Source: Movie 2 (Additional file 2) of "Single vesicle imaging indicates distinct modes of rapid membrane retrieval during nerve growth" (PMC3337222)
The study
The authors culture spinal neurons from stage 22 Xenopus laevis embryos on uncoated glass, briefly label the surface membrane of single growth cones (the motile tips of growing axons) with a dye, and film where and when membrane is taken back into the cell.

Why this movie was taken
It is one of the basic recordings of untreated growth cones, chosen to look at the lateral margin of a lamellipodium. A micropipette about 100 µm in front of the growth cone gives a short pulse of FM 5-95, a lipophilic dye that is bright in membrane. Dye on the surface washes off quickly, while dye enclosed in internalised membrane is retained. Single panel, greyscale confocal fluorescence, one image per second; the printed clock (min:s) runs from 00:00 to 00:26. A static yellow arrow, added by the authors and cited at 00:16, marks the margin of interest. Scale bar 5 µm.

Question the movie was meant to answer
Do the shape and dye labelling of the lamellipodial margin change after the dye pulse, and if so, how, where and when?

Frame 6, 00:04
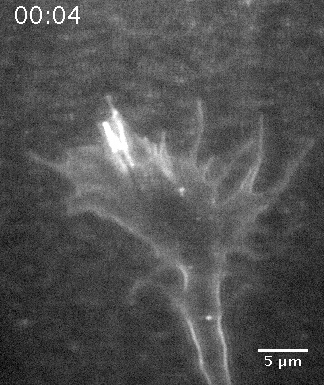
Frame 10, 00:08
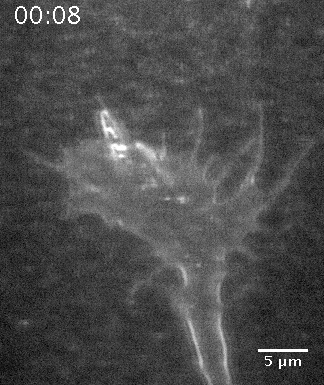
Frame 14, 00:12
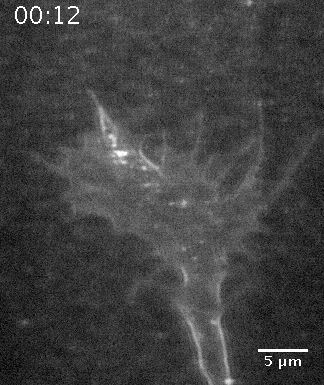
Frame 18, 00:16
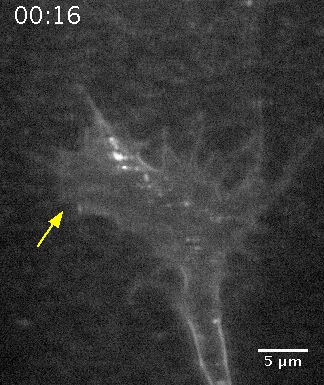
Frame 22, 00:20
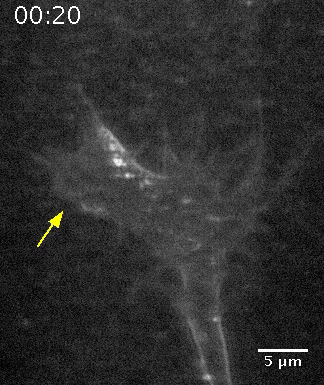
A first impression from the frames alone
Front and side go through the same sequence about 20 s apart: smooth fold, mesh within one second, then spots. Seen: the two smooth frontal folds at 00:04 become a mesh with dark gaps at 00:05, then resolve into a row of persistent spots by about 00:13-00:16. The smooth lateral ridge at 00:24 becomes a looped, patchy band at 00:25. Inference: both could be one stereotyped programme, with the front serving as a preview of the unfilmed lateral outcome. If so, the lateral spots should sharpen and drift rearward roughly 8-12 s after 00:25. The notes treat the two sites separately.

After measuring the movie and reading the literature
Folds open into meshes, but timing varies
Bright membrane folds at the front and side of this nerve growth cone both turn patchy within about a second, but the film ends before the side can be seen to form lasting spots, and only three of eight folds examined changed that fast.

Two things could not be tested: whether the side fold ends in lasting spots, because only two frames follow its change, and what causes the change, because a single optical plane shows neither height nor sealing.

A growth cone throws up folds of surface membrane and takes some of it back inside. The first reader proposed that the front fold rehearses what the side fold does twenty seconds later: smooth line, mesh, spots.

The two changes are visible. At the side, the retracting margin gathers into a ridge that narrows to 0.8 µm and brightens until 00:24, then in one frame becomes a patchy band 1.8 µm wide. At the front, two bars become a gapped network between 00:04 and 00:05, and spots remain to the end. The front's smooth stage is insecure: nearly 400 pixels are clipped, and neither spot count nor along-ridge variation separates the two frames.

At the side, the strip loses 43% of its signal by the last frame. Seven weak maxima remain at four sigma, against none to two in control boxes, but at five sigma only one. The smooth ridge itself yields six at five sigma. When the front's network and spots are dimmed to match, most vanish into the noise, so vesicles are neither shown nor excluded by these pixels. The authors mark vesicles in these frames.

Shared timing is not supported. Across eight folds in five cells, three changed within about a second: both here and, blurred, one in Movie 13. In Movie 1, one ridge opens as loops travelling from base to tip over at least thirteen seconds; its neighbours bead gradually; another cell's ridge is still partly a smooth line at the end; and another shows no clear mesh. A third fold in the present cell becomes a thin receding edge. Loops or patches were clear in four of eight folds, weak in two and absent in two. Some front spots may date from one or two seconds after the mesh, so the predicted 8-12 s delay lacks support, and the figure and movie clocks disagree by two seconds.

The paper already contains the core: lateral ridges followed immediately by vesicles, dorsal ridges yielding beads on a string, and a discussion that treats both together. Its figures show this cell's front network and Movie 1's loops. What is left is a name for the loop stage and the remark that its speed varies. My inference is a fold pinching or lying down; volumetric imaging with a fluid marker would be needed to test it.

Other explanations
1. The side fold relaxes flat or leaves focus without forming vesicles (about 0.35, side only). FOR: 43% signal loss f26-f28; one 5-sigma spot at f28. AGAINST: seven 4-sigma maxima versus 0-2 in controls; authors mark vesicles there. Power test: frontal network/spots dimmed 2.8- or 6-fold in f28 noise give only 1.5-4.6 or 0.4-0.6 detections, so lack of spots cannot decide.
2. The front's smooth stage is display clipping (about 0.3). FOR: heavy clipping f4-f6; detector and variation measures do not change at f6-f7. AGAINST: gaps appear in one frame across the clipped outline while whole-frame mean hardly changes (81.1 to 80.5); line-to-loop change is seen in Movie 1, where the brightest parts are also partly clipped.
3. Fixed programme with predictable delays (about 0.07). FOR: about 1 s at two sites here and one in Movie 13. AGAINST: the other 5 of 8 folds.
4. Resemblance without shared mechanism (about 0.2). FOR: the side ridge forms from a retracting margin during filming, whereas the frontal fold is already there at first labelling. AGAINST: similar final steps. No molecular test available.

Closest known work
PMC3337222 (source, opened): nearest. Same ridge-to-vesicle change at dorsal and lateral ridges. Left as new: only naming the loop stage and the fold-by-fold comparison of its speed. PMC8355319 (opened, passages): lattice light-sheet macropinocytosis; one ruffle area can yield several macropinosomes, ruffles can fuse back, and with PI3K inhibited spherical forms collapse back unsealed. Different cells, 3D, larger organelles. PMC10565356 (opened, passages): growth-cone macropinocytosis with FM dye and dextran after Netrin-1; endpoint images, no fold sequence in passages read. PMC5481797 and PMC8042924 (search abstracts only): circular dorsal ruffle fronts, Rac1-driven ruffles.

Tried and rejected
Along-ridge coefficient of variation did not separate smooth from mesh (front 0.37-0.40 over f5-f9; lateral 0.14-0.23). The 5-sigma spot count is not specific: 12 on the front at f6 and 15 at f7, six on the smooth lateral ridge at f26. A threshold-based front-speed estimate in Movie 1 was non-monotonic because the ridge clips and bends, so the base-to-tip order rests on the eye alone. No negative control for fold collapse was available: the cytochalasin movie had no comparable fold. No duplicated frames.

